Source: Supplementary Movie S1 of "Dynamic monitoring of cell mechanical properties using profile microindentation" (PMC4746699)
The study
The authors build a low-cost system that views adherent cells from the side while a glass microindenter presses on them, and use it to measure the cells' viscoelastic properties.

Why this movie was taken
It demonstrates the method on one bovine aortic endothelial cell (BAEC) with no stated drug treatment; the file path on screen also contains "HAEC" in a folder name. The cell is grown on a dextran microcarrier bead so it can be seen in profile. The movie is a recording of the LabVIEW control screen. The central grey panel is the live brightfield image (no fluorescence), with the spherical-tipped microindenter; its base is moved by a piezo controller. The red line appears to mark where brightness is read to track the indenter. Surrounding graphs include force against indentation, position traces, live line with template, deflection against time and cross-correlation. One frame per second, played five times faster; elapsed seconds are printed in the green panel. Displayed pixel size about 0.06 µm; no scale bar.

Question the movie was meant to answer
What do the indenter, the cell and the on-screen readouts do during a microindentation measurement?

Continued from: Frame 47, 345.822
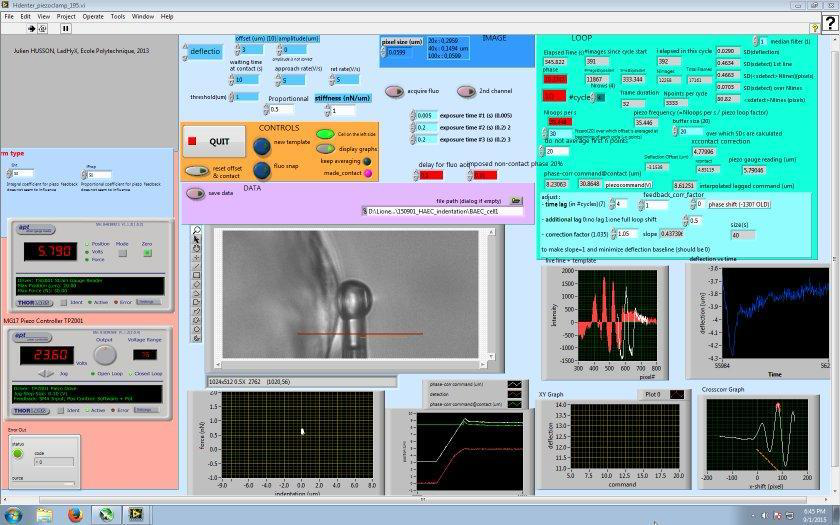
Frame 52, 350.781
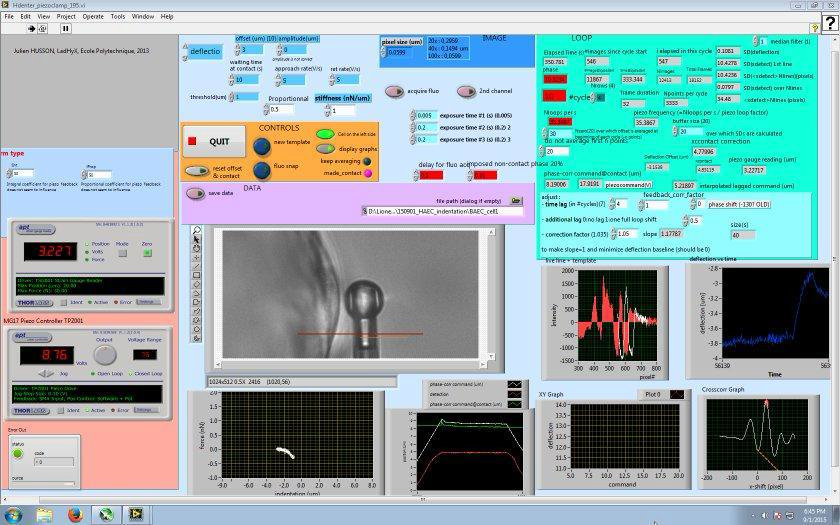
The endothelial cell has finished its second hold and is letting go of the tip. During the last 2 to 3 s under load its force crept only to about 0.55 nN, again about half the peak, so a similar elastic share seems to outlast the fast relaxation. From about 348.4 s the base retreats at 1.4 µm/s. Force drops steeply and crosses zero within a few tenths of a micrometre of the first crossing. The dent again probably lags the withdrawing tip, but the flank is back within about 0.1 µm of its resting outline by the end of this interval.

Deflection overshoots to about −2.86 µm, an apparent pull near −0.3 nN, slightly more than before. It fades to near zero within about a second as a gap opens, with slope 1.18 as the tip springs back. The sphere's far edge again leads its base by the same amount, so the forward pull on the tip is probably real.

The shift before contact was only about 0.1 µm at similar tip-to-cell distances. This asymmetry favours adhesion formed during the 10 s of contact, probably through glycocalyx or membrane, although no tether is visible. In other work, bovine aortic endothelial cells touched by a probe for 8 s yielded membrane tethers on withdrawal (PMC3498650).

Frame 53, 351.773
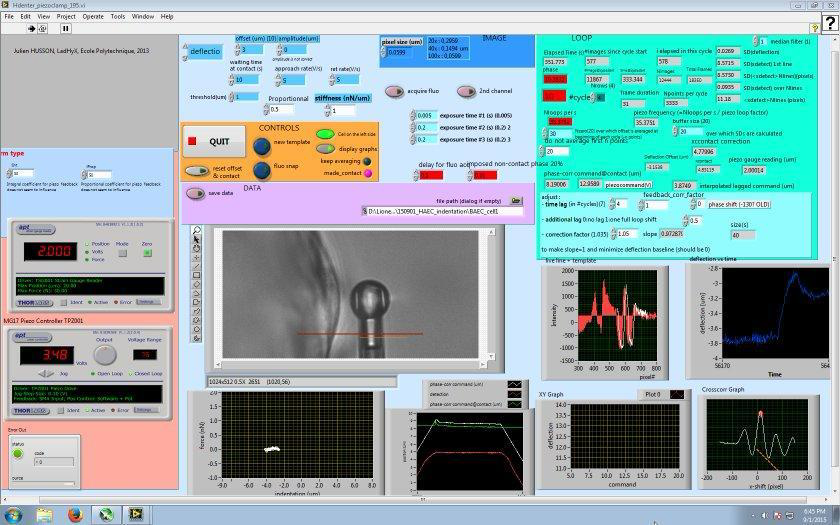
The endothelial cell is unloaded again and has no detectable link to the tip. The base retreats at about 1.4 µm/s (lagged command 5.22 to 3.87 µm), and force traces a nearly flat streak around zero from about −2.5 to −4.2 µm. The slope of 0.97 fits a tip following its base without bending. The gap widens, no tether is visible, and the cell's flank stays smoothly convex, so no lasting dent is evident at this resolution.

The apparent pull after contact has not returned. If it was adhesion, the membrane or glycocalyx bonds were probably short-lived. In other cells, thin membrane tethers often pull with only tens of piconewtons, which could hide in this noise.

Deflection dips slightly below its resting level, to about −3.17 µm, late in the retreat, much as it did in the first cycle. This repeat supports a position-dependent tracking error over a response from the cell. The contact lamp stays lit, again probably latched.

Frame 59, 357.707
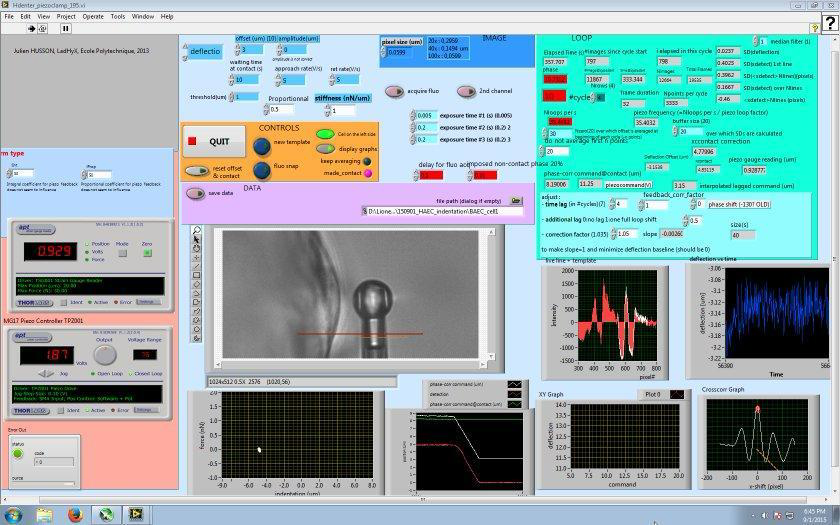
The endothelial cell is at rest again after its second push, with no detectable load on the tip. The base finished its retreat within about half a second of the last note and has held still for roughly 5 s (lagged command 3.15 µm, slope near 0). Its flank keeps a smooth convex outline across a wide gap of medium, so any cortical or cytoplasmic recovery still under way is too small to see.

Force sits in one cluster near zero at about −4.7 µm, and deflection is back around −3.13 µm, as after the first cycle. The cell has therefore left no lasting pull on the tip; only a tether weaker than several tens of piconewtons could be hidden in this noise. The late-retreat dip to about −3.17 µm again recovered as the base stopped, supporting a tracking error over a cell response.

Two pushes left no visible change in shape, but whether the cell's stiffness has been maintained would need a third.

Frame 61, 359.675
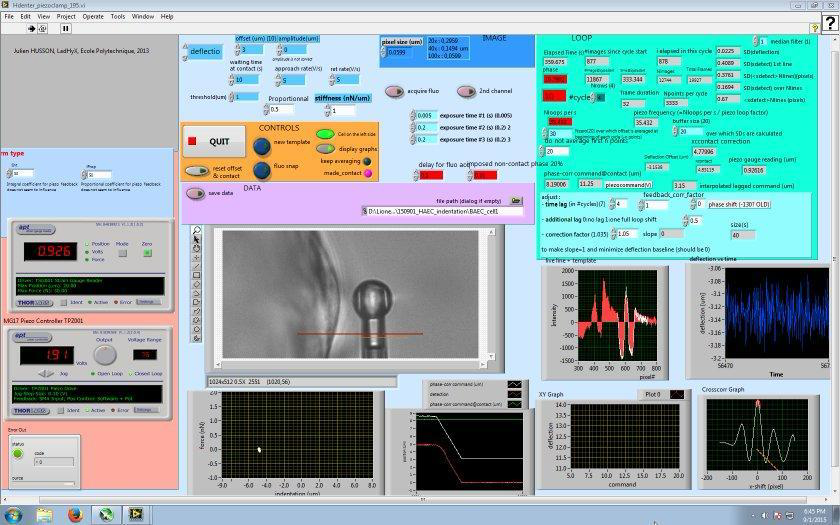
The endothelial cell stays unloaded and visibly unchanged, now about 7 s after the base stopped for the second time. Its flank keeps the same smooth convex outline, and the brightness pattern where the tracking line crosses its edge is essentially constant, so any cortical or cytoplasmic recovery still under way is too small to resolve.

Nothing from the cell is loading the tip detectably: force remains one cluster near zero at about −4.8 µm, and deflection scatters around −3.13 µm without a trend. The displayed deflection SD is about 0.02 µm, or roughly 0.02 nN per reading. A steady pull that developed during these 2 s should therefore show as a shift, though a weak constant one could hide in the baseline offset.

After the first push, about 20 s without load was enough for a similar onset and stiffness on reloading. The cell is probably resetting in the same way now, but a still outline cannot show whether its actomyosin cortex has regained its tension.

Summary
The endothelial cell behaves as a viscoelastic body. From other work, its actomyosin cortex, filaments and cytosol probably share the load. Both pushes follow the same sequence:

- First push: The cell is untouched until just after 303.2 s, then pushes back, stiffening from about 0.8 to 1.5 nN/µm and peaking near 1.4 nN. Held at a nearly constant dent of roughly 1.3 µm, its force relaxes to about 0.7 nN by 315 s. The tip retreats until about 319 s, with a brief apparent pull.
- Rest: The cell's flank is back within about 0.1 µm of its resting outline by 317 s, and the force baseline returns. The base is parked until about 334 s.
- Second push: By 337.9 s the cell resists again, with much the same force at the same base advance. Force peaks near 1.1 nN and relaxes to about 0.55 nN by 348.4 s. Release is followed by another apparent pull, then quiet until 359.7 s.

The cell thus yields under load, keeps about half its peak force and visibly recovers its shape.

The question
The movie answers this clearly for the sequence, but only partly for cell mechanics. The indenter follows its base freely (301–302 s, 335–336 s; slope near 1), then lags on contact (304 s, 338 s; slope 0.57–0.50). During the holds (about 10 s each), the cell's force declines while feedback keeps the tip nearly still. On retreat (315–318 s, 348–351 s) force crosses zero, briefly reverses and returns to baseline.

The sphere hides the floor of the dent, but its rim sits 1.2–1.3 µm inside the flank's resting outline during the holds, while the flank 6 µm or more away moves less than about 0.1 µm. The dent is therefore local, and force is read from the bent indenter. Small tracking error, a shifting contact reference and only two pushes on one cell limit quantitative conclusions.

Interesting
1. Mechanical reset. After about 20 s without load, the cell shows similar onset, force at matched base advance, late-loading stiffness (1.4 versus 1.5 nN/µm) and fractional relaxation. Its load-bearing network may recover within seconds without reinforcing. Confidence is moderate. Vary the rest time over many cells, with and without blebbistatin or latrunculin.

2. Persistent half of the force. About half the peak remains late in each hold, which could reflect cortical tension, intermediate filaments or the nucleus. The tip moves back by less than 0.1 µm after the peak, so overshoot adds only a little to the early drop. Force is still creeping when the hold ends, and the source of the remainder is unknown. Hold for minutes, then compare myosin inhibition, vimentin depletion and indentation away from a labelled nucleus.

3. Pull after contact. The cell apparently pulls the tip by 0.2–0.3 nN on release, more than the roughly 0.1 nN shift before contact. The sphere's far edge shows the same forward lead, so local tracking error is unlikely and glycocalyx or membrane adhesion is favoured; tethers have been pulled from this cell type after an 8 s touch (PMC3498650). Confidence is moderate, because no tether is visible and part of the signal may depend on position. Compare passivated tips, heparinase treatment and different contact times, and measure optical error with a stationary cell-like edge.

